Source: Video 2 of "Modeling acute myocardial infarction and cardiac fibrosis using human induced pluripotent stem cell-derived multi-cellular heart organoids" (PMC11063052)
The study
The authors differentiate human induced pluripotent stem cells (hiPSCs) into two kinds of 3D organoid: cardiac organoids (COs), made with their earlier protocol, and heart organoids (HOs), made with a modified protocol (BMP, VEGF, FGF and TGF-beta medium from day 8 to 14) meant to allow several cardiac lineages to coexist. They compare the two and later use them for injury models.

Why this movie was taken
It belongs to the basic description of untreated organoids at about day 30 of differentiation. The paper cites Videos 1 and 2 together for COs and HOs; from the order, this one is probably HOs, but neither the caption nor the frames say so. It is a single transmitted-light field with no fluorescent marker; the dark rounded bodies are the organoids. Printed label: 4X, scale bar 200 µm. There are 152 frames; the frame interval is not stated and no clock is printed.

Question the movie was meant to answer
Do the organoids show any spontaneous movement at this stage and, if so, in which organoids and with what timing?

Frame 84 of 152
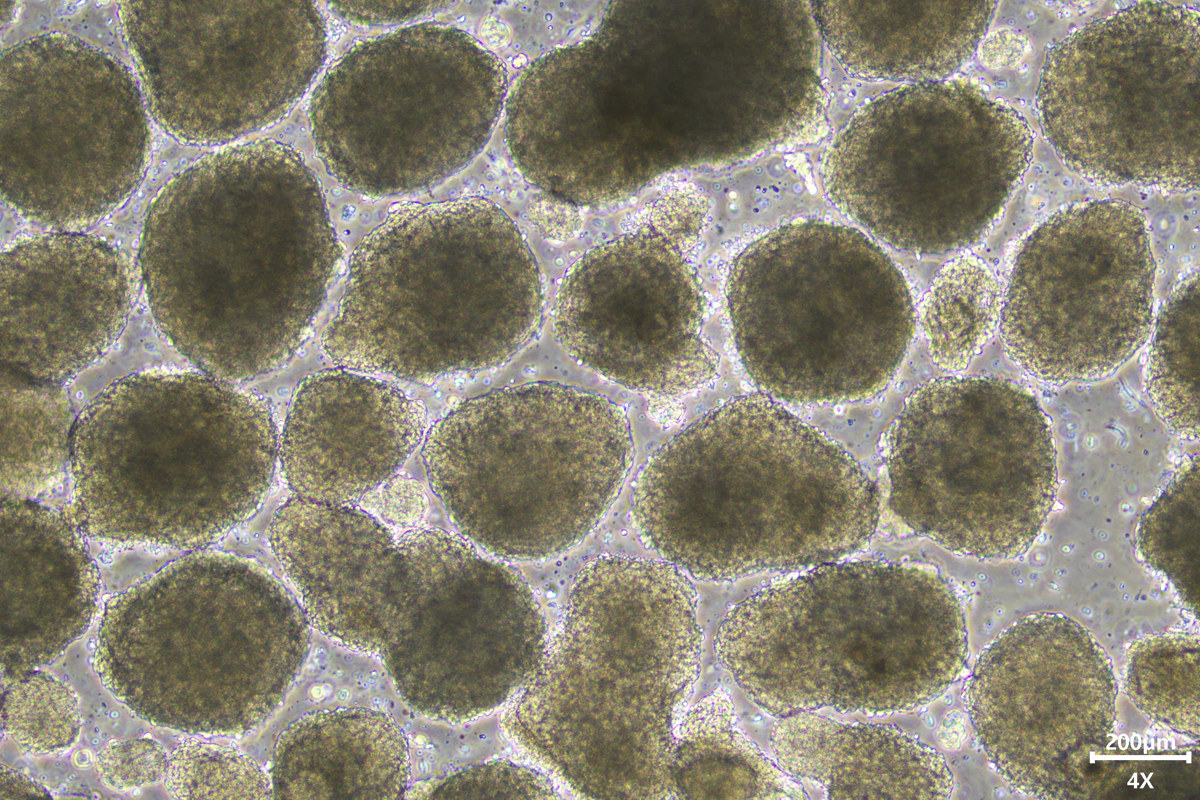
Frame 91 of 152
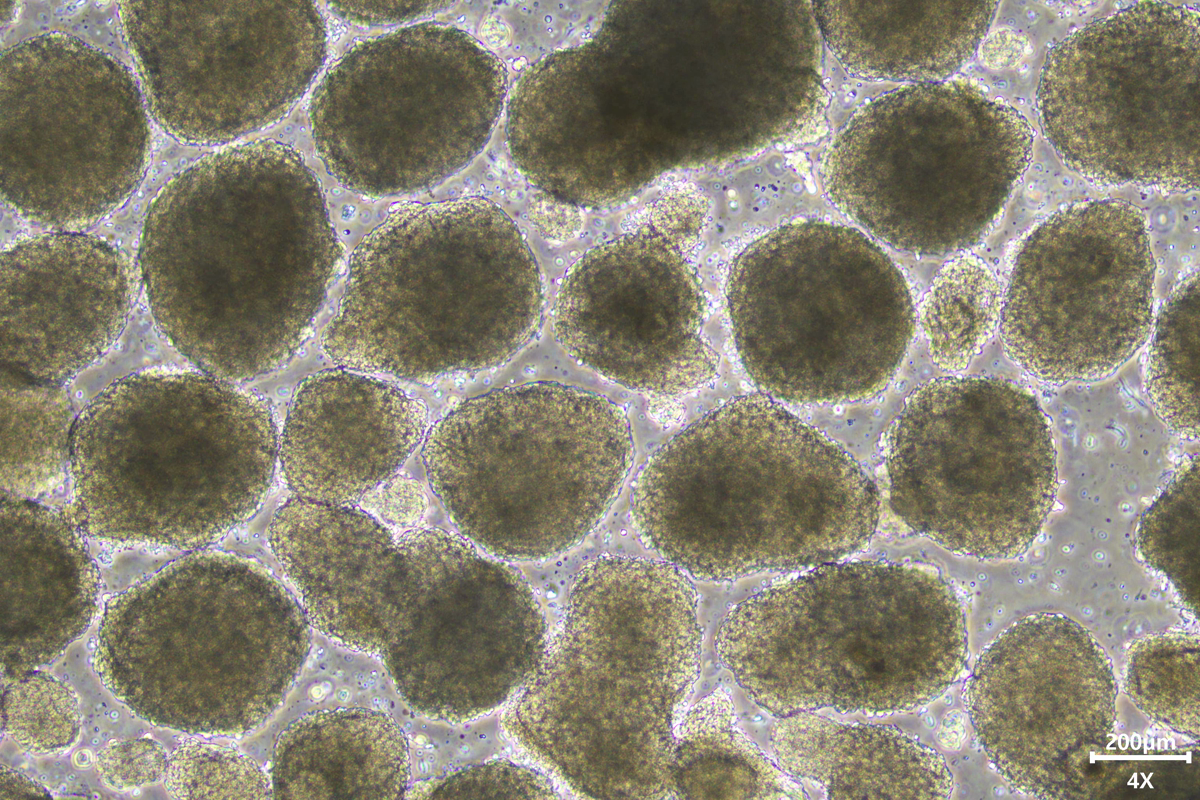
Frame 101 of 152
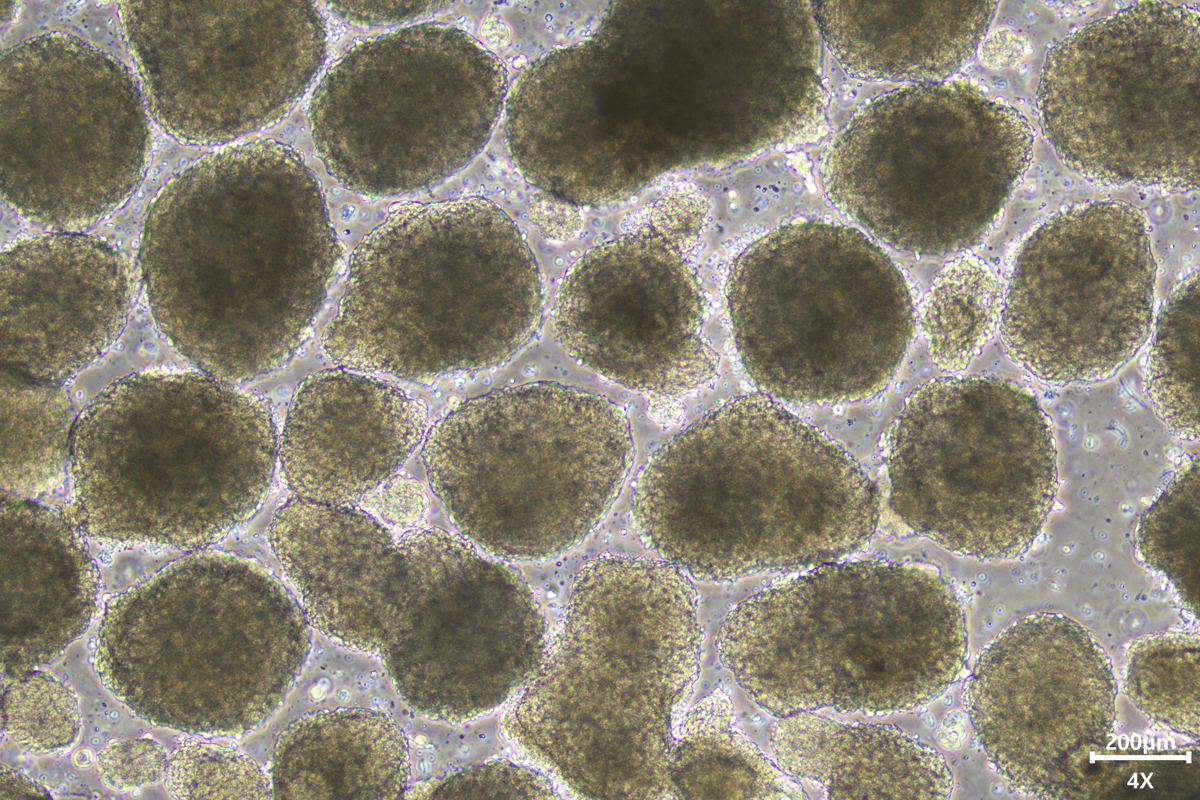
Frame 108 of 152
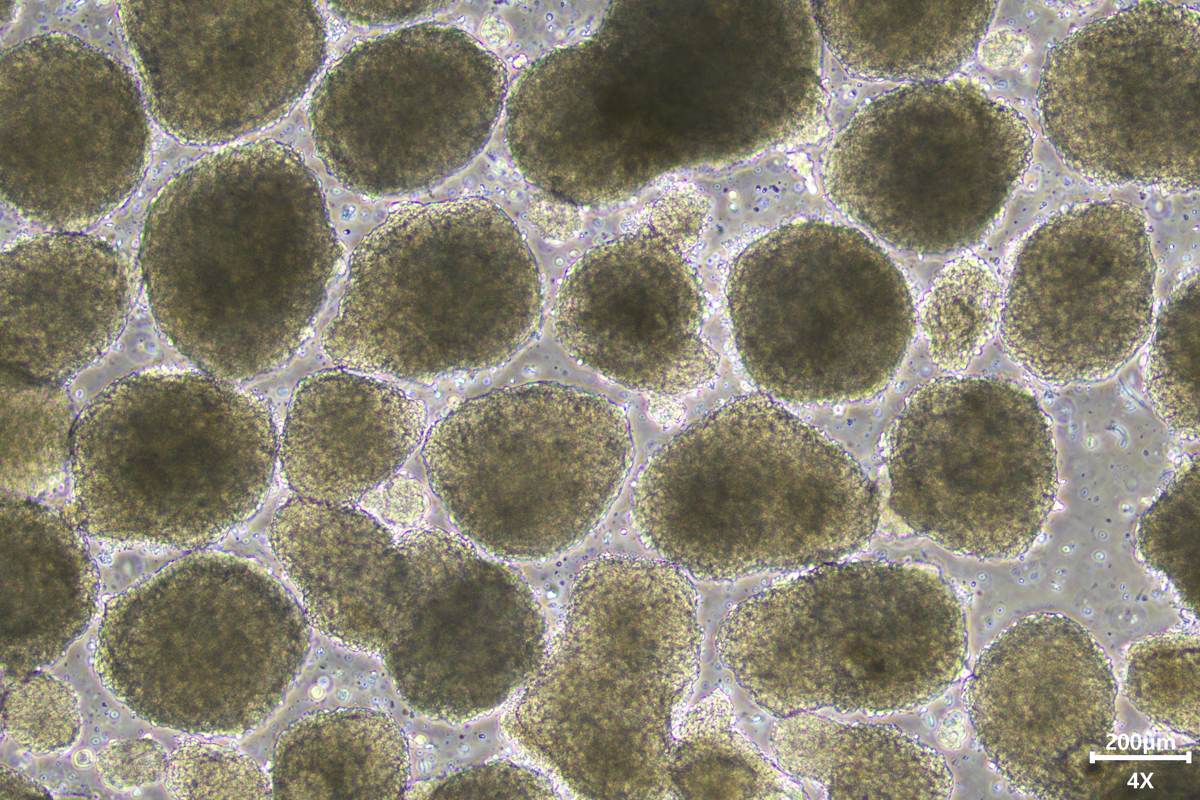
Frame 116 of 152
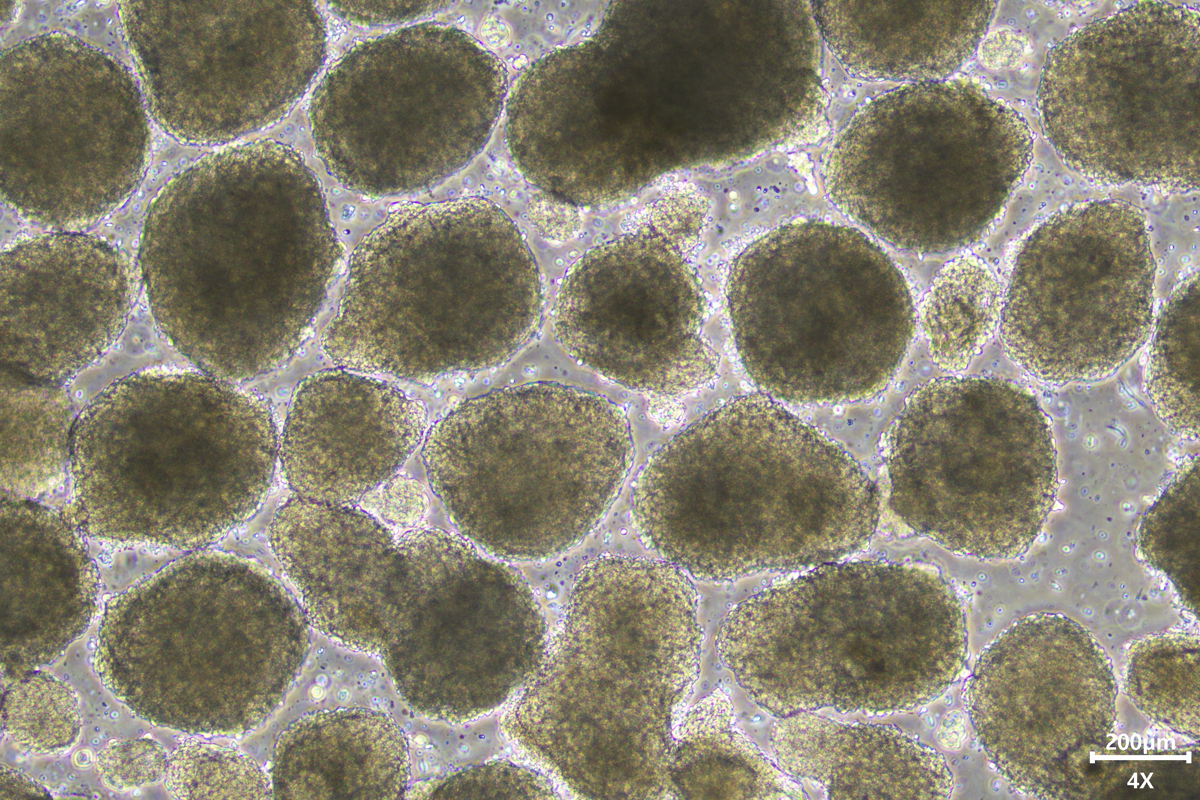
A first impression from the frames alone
Separately paced organoids drop out one after another, so beating thins across the dish. Seen: last onsets are staggered, at frame 17 (lower-left), 42 (pale), 80 (waisted), 88 (fused) and 99 (beside the aggregate). The last three had each beaten three times at intervals of 34 to 41 frames and then missed the next beat. Among the eight clearly followed organoids, about ten onsets fall in the first third, eight in the second and four in the last. A floating speck keeps drifting steadily, which argues against a change in frame rate. Established: iPSC-cardiomyocyte pacing slows with cooling and with changes in pH or ions. Inference: organoids that share no trigger may share a slow environmental drive, such as cooling or CO2 loss on the stage or illumination, acting on pacemakers with different reserve. The alternative is that each tissue pauses at random and the clustering is chance. This matters because a falling baseline would mimic an injury effect in later models.

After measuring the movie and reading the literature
Five heart organoids pause; many others keep beating
Five of fifteen tracked lab-grown heart organoids fall silent during this short film, but the other ten do not slow or fade together, so a dish-wide decline is not established.

Heart organoids in one dish keep separate slow rhythms. The first reader saw five stop in turn and inferred that beating was thinning everywhere, perhaps through cooling or loss of CO2. The cause cannot be tested here: there is one short film, and no temperature or calcium record of it.

The five stops are real. Displacement tracking puts last onsets at frames 16 (lower-left), 41 (pale), 79 (waisted), 87 (fused) and 98 (beside the aggregate), all within one frame of the reader's. The margins then lie flat. Later motion of the lower-left organoid coincides with its neighbour's beats and is probably passive.

Thinning across the field is not established. Of 15 tracked units, 10 do not end in a long silence. All 50 onsets split 19, 15 and 16 by thirds, which random shifts often match (P=0.27). This result is fragile: keeping only strongly moving or non-edge organoids gives P values of 0.035 to 0.09, and long silences number five at the end against two at the start. Those subsets all contain the five picked because they stopped; the ten others give 11, 11 and 16. One organoid starts only at frame 67, and another skips a beat between 81 and 131.

In the cardiac-organoid film, 18 units show long gaps at the start (6), middle (4) and end (5), and totals of 14, 18 and 14. Pausing therefore does not need a falling dish.

A progressive decline should slow survivors. Their intervals are unchanged (median last-to-first ratio 1.04 in 12 units). Cooling is reported to slow stem-cell cardiomyocytes and lengthen their field potentials, yet contraction shortens in the longest-beating organoids; over 15 units the trend is P=0.07.

I favour individually intermittent pacemakers sampled for a few beats (about 75%), with a shared decline at about 15%. A dish that was already cool, rather than cooling, is possible: the paper's control heart organoids beat about every 1.3 s in calcium assays, against an inferred 3-4 s here. That comparison depends on a frame rate inferred from the stated 14-15 s clips.

The paper plots only the fraction beating for this experiment, 100% at day 30, and the figures viewed show no pauses. Spontaneous pauses that distort short-window counts are known from rat engineered heart tissue. What remains is a modest caution: a clip this short is a poor measure of one organoid's rate.

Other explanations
1) Shared slow decline (progressive cooling, CO2 loss, light), about 15%. For: staggered stops, subset counts, excess of end gaps. Against: ten un-named units rise 11/11/16, intervals unchanged, video 1 flat. hiPSC-CM rate falls with cooling, beating stops near 20 C, and field potentials lengthen; here contraction times in long-beating organoids shorten (ROI 5: 22.5/17.1/15.7; ROI 17: 19.7/16.3/15.0; ROI 23: 21.4/15.4/10.0 frames), and short ones stay (fused 9.8/10.5/10.4).
A steady, already cool dish is different and fits the best reading: the paper's control HOs have calcium peaks about 1.3 s apart and about 80 beats/min on electrodes, far faster than 3-4 s here. This rests on the inferred frame rate, and preparations differ (Fig 6A's calcium bath had a field stimulator).
2) Transient after handling, about 8%. For: fused, pale and waisted fire within frames 7-9 and again at 41-46. Against: late starters; no contraction-time trend in video 1 (ratio 1.0, P=0.73).
3) Artefact (focus, drift, compression), about 2%. Against: other organoids beat in the same frames; quiet-organoid drift is about 0.35 px; key-frame-like jumps at 61 and 121 do not match the stops.

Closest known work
All opened by searched passages, not in full.
PMC4160570, nearest: rat engineered heart tissue without test drug (50 nM epinephrine) alternates 8-10 s bursts with 30-40 s inactivity, and counts in a 60 s window are called relatively meaningless. Same: spontaneous pauses distort short-window counts. Differs: rat, 4.4-4.6 Hz, fibrin tissue. Left as new: only that single missed or delayed beats and late starts occur in these free-floating human organoids.
PMC3197640: human EHT very regular; irregular with proarrhythmic drugs. Differs: regular baseline.
PMC6773847: beat-rate variability in hESC/hiPSC embryoid bodies, citing Mandel for it. Differs: variability rather than long pauses.
PMC10098744: hiPSC-CM rate versus temperature, stopping near 20 C; tests the cooling rival.
PMC12900431: hiPSC-CM spheroids at 0.33-1.26 Hz, with frequency varying about 18.5% in experiments of an hour or longer.
PMC5618030: optical tracking of cardiac organoids; no pauses in the passages found.

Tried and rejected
Whole-frame difference: drift and key-frame jumps dominate. Median-filter detrending distorted baselines; raw traces used. Speck correlation too noisy. Shared interval lengthening not found; beat prolongation not found, trend reversed. My own first claim that onset counts do not fall was weakened by subset tests. Calcium movies 11 and 12 have held steps.

